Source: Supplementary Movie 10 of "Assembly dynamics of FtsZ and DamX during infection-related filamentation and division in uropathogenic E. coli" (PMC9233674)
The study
The authors use live fluorescence microscopy to follow growth and division of the uropathogenic E. coli strain UTI89, and examine two division proteins, FtsZ and DamX, in rods and in long filaments.

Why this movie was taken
It belongs to the tests of what deleting damX does in cells grown in LB, outside the infection model. Cells carry a plasmid producing FtsZ-mCitrine, which marks FtsZ, a protein that organises the division machinery into a ring (Z-ring). Left pair: an elongated UTI89∆damX cell, FtsZ-mCitrine fluorescence (white on black) beside bright field. Right, smaller pair: rod-shaped cells as reference, fluorescence beside bright field; whether these rods are also ∆damX is not stated in the caption. The right pair is blank by the last frame. The printed clock runs from 0 to 40 min over 9 frames, so probably 5 min apart. Scale bars 4 µm.

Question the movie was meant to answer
Where is FtsZ-mCitrine over time in an elongated ∆damX cell, and how does this relate to where and when cells divide, compared with rods?

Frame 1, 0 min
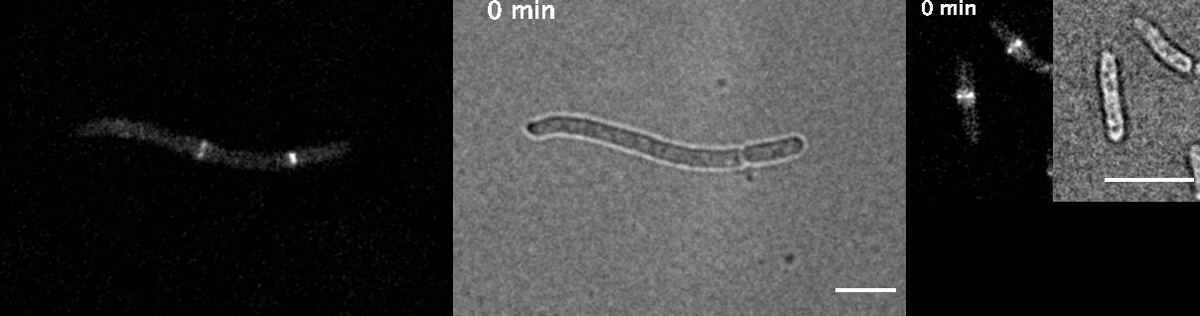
FtsZ is a tubulin-like GTPase whose short, treadmilling filaments gather under the inner membrane as a Z-ring. The ring recruits the enzymes that build septal peptidoglycan, and the envelope then constricts and splits. In other E. coli work, the Min system and nucleoid occlusion keep rings away from the poles and off unsegregated DNA, which places a rod's ring at midcell. DamX is a septal protein with a peptidoglycan-binding SPOR domain, and UTI89 needs it for filamentation during infection (PMC4981707). Here the test is whether an elongated cell lacking DamX can still place rings and divide at them.

The elongated ∆damX cell, roughly 19 µm long, already has two FtsZ-mCitrine bands across its width above a diffuse cytoplasmic pool. The brighter band lies about 4 µm from one pole, exactly where bright field shows a sharp septum-like notch, so division there is well advanced. Whether the cytoplasm is already partitioned cannot be seen. The fainter band, nearer the middle, has no clear indentation and is probably an earlier ring. The long stretch beyond it has no band, only a loose FtsZ enrichment about 1 µm broad near 3 µm from the far pole, possibly filaments starting to gather.

The reference rod, about 4 µm long, carries one midcell ring and no obvious constriction, so it seems to be at an earlier stage than the filament's notched site.

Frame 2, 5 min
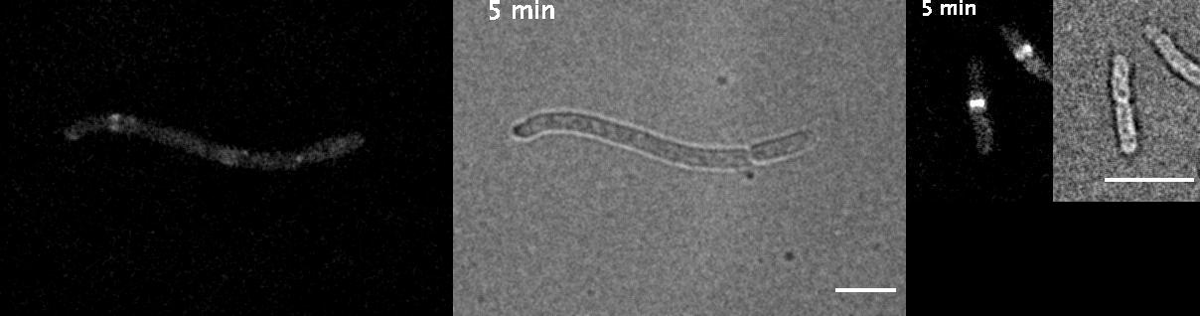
The ∆damX filament is redistributing its FtsZ: the bright band at the notched site has collapsed to a faint spot, while bright field still shows the sharp septum there and the short end compartment now sits at a slight angle to the rest. In other E. coli work, FtsZ starts leaving the septum while the late division protein FtsN is still accumulating there (PMC9426451), so this probably marks late division, although the daughters have not visibly separated.

The second band has left its site near the middle without an indentation. Looser FtsZ patches now lie about 4.6 µm from the septum instead of about 6 µm, although the filament has lengthened by roughly a tenth, so growth cannot account for the shift. My reading of that band as an earlier ring on its way to dividing is therefore weaker; its filaments probably disassembled and are gathering again nearer the septum. The loose enrichment near the opposite pole has condensed into a narrower cluster about 3.5 µm from that pole, now the brightest in the filament, possibly a ring starting partly from recycled subunits.

The rod keeps its ring at midcell, slightly narrower across the cell and no dimmer, and bright field now shows a first shallow notch at it, so constriction has begun.

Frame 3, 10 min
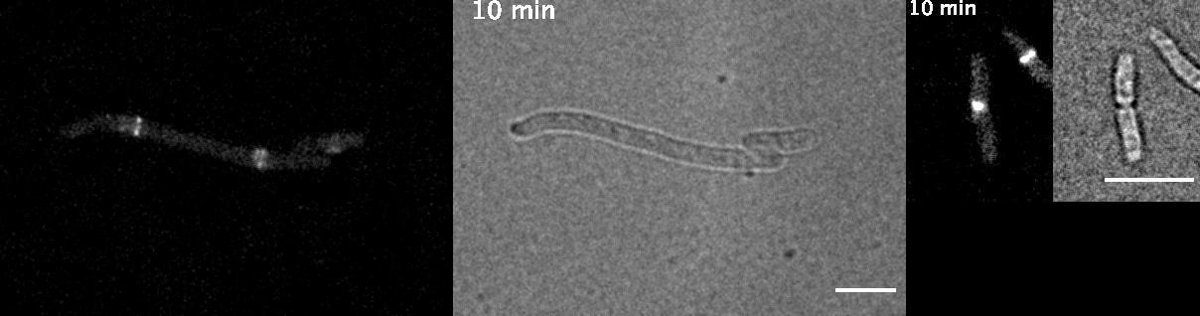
The ∆damX filament has completed a division: the short end cell has come free and slid alongside the new pole, so DamX is not required for separation at this site. Since FtsZ had already largely faded there at 5 min, this supports the earlier reading of late division.

The remaining filament now has two distinct FtsZ-mCitrine bands, each about 5 µm from a pole. The broader one lies close to where growth (about 2.5 µm over this unit) would carry the 5 min patches nearest the old septum, so FtsZ has rebuilt a band there, nearer the new pole than the original middle ring was. The other is narrow with bright edges, as expected for a ring seen side-on, and stands roughly 1.5 µm farther inward than growth alone would carry the 5 min cluster; a fainter patch remains nearer that cluster's expected place. FtsZ there has probably shifted or reassembled inward as the filament chose a site farther from the pole. Subunits released from the old septum may have helped. Neither site is visibly constricted. The freed cell has only a weak patch, partly confused by overlap.

The rod's midcell notch has deepened and its FtsZ has condensed to a compact spot there, as expected for a closing ring.

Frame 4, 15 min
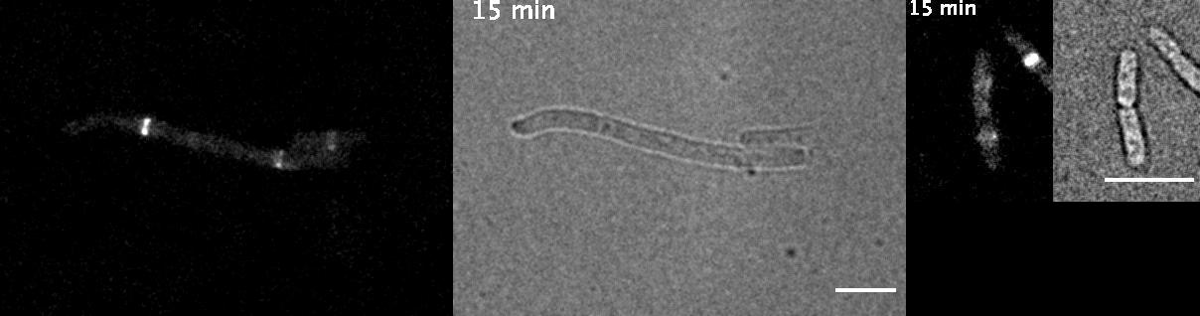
The rod has dismantled its Z-ring: the compact midcell spot of 10 min is gone, while the bright-field notch is deep and the halves still lie end to end. FtsZ-mCitrine is now diffuse in both halves and probably somewhat stronger than before, as expected if ring subunits returned to the cytoplasm, with a dim gap at the notch. Faint patches inside each half may be the next rings starting. This repeats the order seen at the filament's first division, where FtsZ left before the cells parted. The neighbouring rod is a step behind: its ring, two bright edges at 10 min, has merged into one spot, consistent with a narrowing ring.

The ∆damX filament, now about 20 µm, keeps both rings. The one farther from the freed cell is brighter and sharper, and bright field shows a faint line across the cell there, perhaps an early septum. The other has shrunk to a smaller, weaker focus beside the freed cell, so overlap hides whether it is constricting. The freed cell shows only a faint possible band.

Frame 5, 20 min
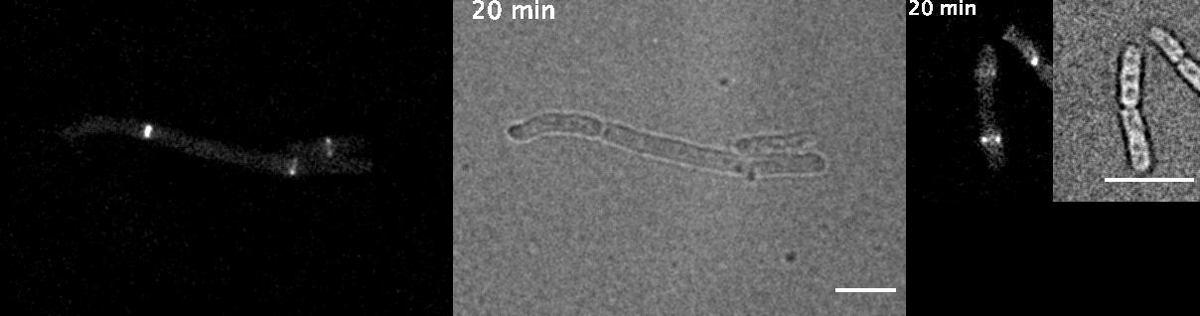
The ∆damX filament is now constricting at the ring farther from the freed cell: its FtsZ-mCitrine has condensed from a narrow band into a compact focus, and the faint line of 15 min has become a clear bright-field notch there. This supports the early-septum reading. The second ring remains a small focus beside the freed cell, where overlap still obscures the envelope. The two rings mark off end segments of roughly 5 to 6 µm, leaving a central stretch nearly twice as long without a ring, so not every potential division site is in use at once. The freed cell now has a distinct band near its middle, so a product of ∆damX division can build a new ring within about 10 min of release.

The reference rod's halves remain end to end, but one has assembled a Z-ring at its own middle, seen as two bright edges where a faint patch lay before; the other has only a weak band. They probably already act as separate cells. The neighbouring rod's focus has shrunk further, consistent with late constriction.

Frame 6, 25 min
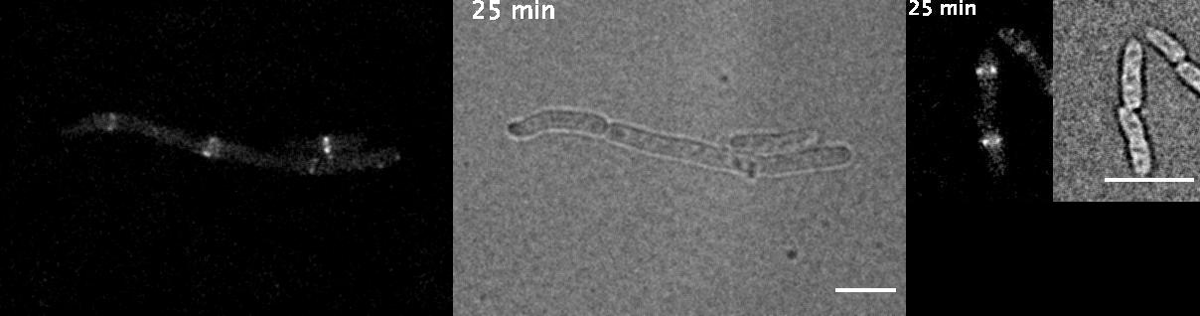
The ∆damX filament has dismantled the Z-ring at its constricting site and assembled new clusters on either side. The compact FtsZ-mCitrine focus of 20 min is gone, while the bright-field notch there remains sharp and the two sides still touch. This again places FtsZ loss before visible separation and probably marks late division; whether the cytoplasm is already partitioned remains unseen.

A broad, two-spotted cluster now lies within the previously ring-free central stretch, and a fainter band lies near the middle of the end segment beyond the notch. Both look like rings still gathering, probably from subunits the closing septum released, which would make site use sequential. The ring beside the freed cell has faded to weak spots, but overlap still hides its fate. The freed cell's own ring has brightened.

In the reference rods, both daughter halves now carry distinct rings while still end to end, and the neighbour's constriction focus has dispersed. Filament and rods thus follow a similar FtsZ cycle.

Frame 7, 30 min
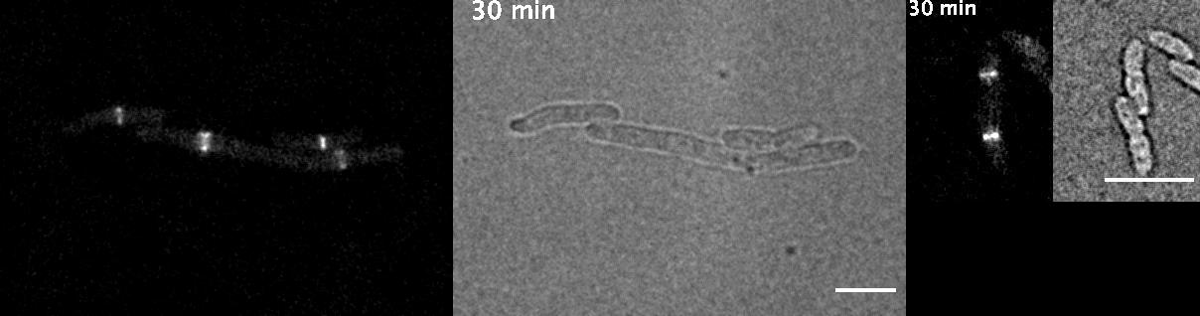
The ∆damX filament has completed a second division, within 5 min of FtsZ loss from that septum being seen: the end cell has come free and slid past its neighbour's new pole. This supports the late-division reading and shows again that separation here does not require DamX.

FtsZ has condensed into new rings. The faint band in the released cell (about 7.5 µm) is now a narrow ring near its middle, and the two-spotted cluster has tightened into a bright band, still slightly split at one edge, probably by filaments coalescing. A fainter band has appeared on the far side of the old ring site beside the freed cell, which stays nearly FtsZ-free. These last two rings stand at about one quarter and three quarters of the whole remaining length (about 18 µm), and each would be over 1 µm off-centre if the old site had divided. Their spacing therefore favours one cell that dismantled a ring without dividing there, but a bend and the overlap near that site leave division possible. The first freed cell's ring is now a compact focus at a slight notch, consistent with early constriction.

The reference rod's daughters have also slipped out of line, about 15 min after their shared ring disappeared, and shallow notches mark their own sharp rings. The neighbouring rod's halves have slipped apart too, only about 5 min after its focus was seen gone, so this lag varies among rods.

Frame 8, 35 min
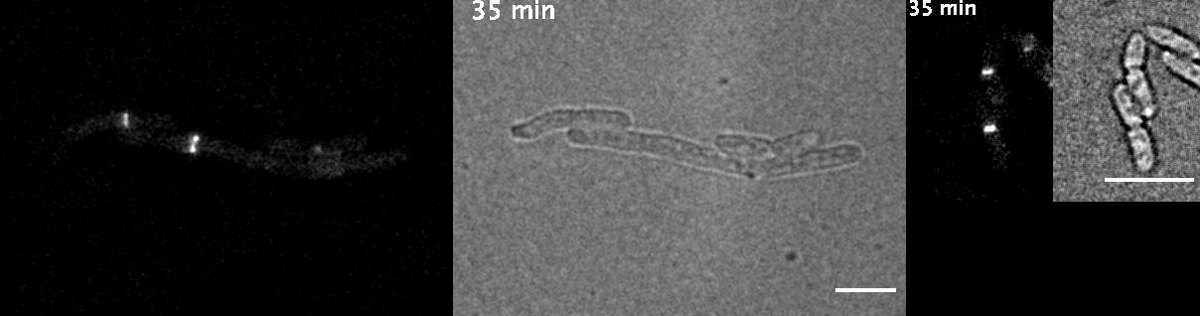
The ∆damX filament's first freed cell is approaching its own division: FtsZ-mCitrine has nearly left its midcell, leaving a faint spot, and bright field now shows a clear notch there. Since this ring became distinct at 20 min, assembly, constriction and loss took only about 15 min, again with FtsZ leaving while the halves still touch.

The other new rings are at different stages. The second released cell's ring persists near its middle and is already a little narrower across the cell. The bright ring of the long remaining unit stays about a quarter of the way along it and has resolved from a split band into a narrow, slightly tilted line with two bright edges, as expected for filaments coalescing into a mature ring, with no clear constriction. The fainter band toward the other end has dispersed into a diffuse patch about 1.2 µm broad without a notch, so it was probably an immature ring reorganising, though focus drift is possible. Whether the old ring site near the bend has divided remains unresolved.

The reference rod's daughters have slid partly alongside each other. Each ring has condensed to a spot at a deepened notch, showing the next round of constriction.

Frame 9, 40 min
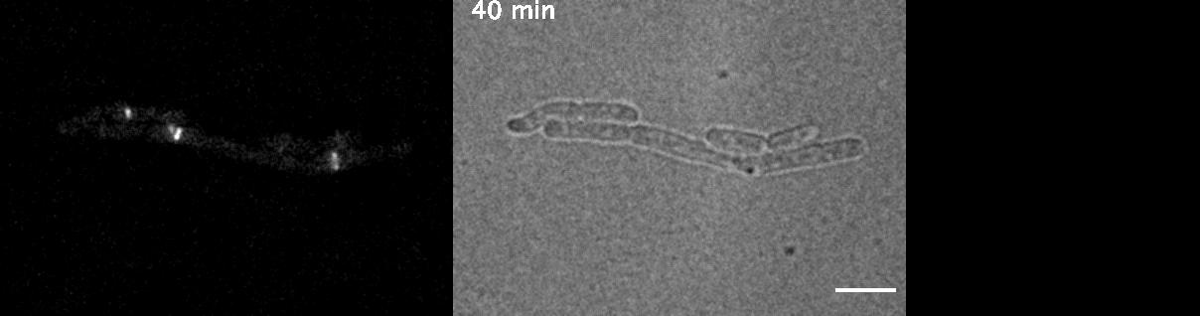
The ∆damX lineage starts another round of division. In the long remaining unit, the bright ring has shortened across the cell from about 1.35 to 1.0 µm, and bright field now shows a faint line and slight notch there, so this site has probably moved from mature ring to early constriction within about 5 min. The second released cell's ring has also shrunk to a smaller spot, consistent with narrowing, though its outline shows no clear notch yet.

The first freed cell has lost its remaining septal FtsZ-mCitrine, and its halves now meet at an angle across a sharper gap, so they have probably separated.

Toward the other end, FtsZ has reassembled into a distinct band about 5 µm from the outer pole. This supports reorganisation of the dispersed immature ring. The band again lies at about three quarters of the unit's length (about 22 µm), with the constricting ring at one quarter. That symmetry fits one long cell using quarter sites better than two cells already divided near the bend, but overlap still hides that stretch.

The reference rods are no longer shown. Up to 35 min they followed a similar sequence: ring, condensation, FtsZ loss, separation. Without DamX, the elongated cell thus still divides at FtsZ sites, with staggered timing along its length.

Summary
FtsZ polymers mark division sites and recruit septum-building enzymes. The envelope constricts, FtsZ leaves, and the daughters part. This elongated ∆damX cell completed that cycle at two sites, and probably at a third in a daughter. At 0 min it had a ring at a notched septum about 4 µm from one pole and a fainter band nearer the middle. FtsZ faded from the septum at 5 min, and the end cell was free at 10 min, when two rings stood about 5 µm from the remaining filament's ends. One condensed and constricted by 20 min, lost its FtsZ by 25 min and released the opposite end cell by 30 min. The other faded by 25 min without a visible division. New rings then formed near the middle of the released cell and at about one quarter and three quarters of the long remaining unit. The first freed cell had a ring by 20 min and had probably divided by 40 min, when the quarter-site ring was probably starting to constrict. The reference rod began constricting at midcell by 5 min, lost its ring by 15 min, and each daughter had a new ring by 25 min.

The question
The movie answers this partly. In the elongated ∆damX cell, FtsZ-mCitrine formed rings at several positions: toward the ends of the long units, near midcell in the short released cells. Division followed at ring sites, clearly by 10 and 30 min and probably by 40 min, but not every FtsZ band led visibly to division where it first formed. Timing was staggered along the filament. Rods showed the same order with one ring per cell. DamX is therefore not required for ring assembly or separation here. Whether its loss changes timing or placement is unresolved: this is one filament, with no DamX-positive filament in the movie, rods of unstated genotype, plasmid-made FtsZ and overlapping cells.

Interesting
First, FtsZ left septa before visible separation, by about 5 min in the filament, about 15 min in one rod and about 5 min in its neighbour. I am confident of the order; the rods' own spread gives no support for a filament–rod difference. Septal cleavage may vary, or daughters may simply stay stuck together. Membrane dye and photobleaching of a cytoplasmic protein, over many divisions, would time compartment closure.

Second, the long remaining unit swapped an off-centre ring (20 min) for rings near its quarter points (30–40 min). These would be 1–2 µm off-centre had the old site divided, so the ring was perhaps abandoned once the end cell's septum changed the unit's length. Min oscillation re-fitting to the new length, nucleoid segregation or limited FtsZ could each explain this. I am confident of the positions, moderately sure the unit was undivided, and unsure of the cause. A membrane dye with labelled nucleoids and MinD would separate these explanations.

Third, FtsZ bands dispersed and regathered 1–2 µm away within 5–10 min (0–10 min near the middle; 30–40 min toward one end). Similar remodelling appears at the same interval in the paper's close-up of a reverting filament (Supplementary Movie 8), where DamX status is not stated but filamentation in infection needs it (PMC4981707), so it is probably not peculiar to ∆damX. Focus drift could mimic fading but not displacement. Rapid z-stacks with a second early ring marker, such as ZapA, would test it.

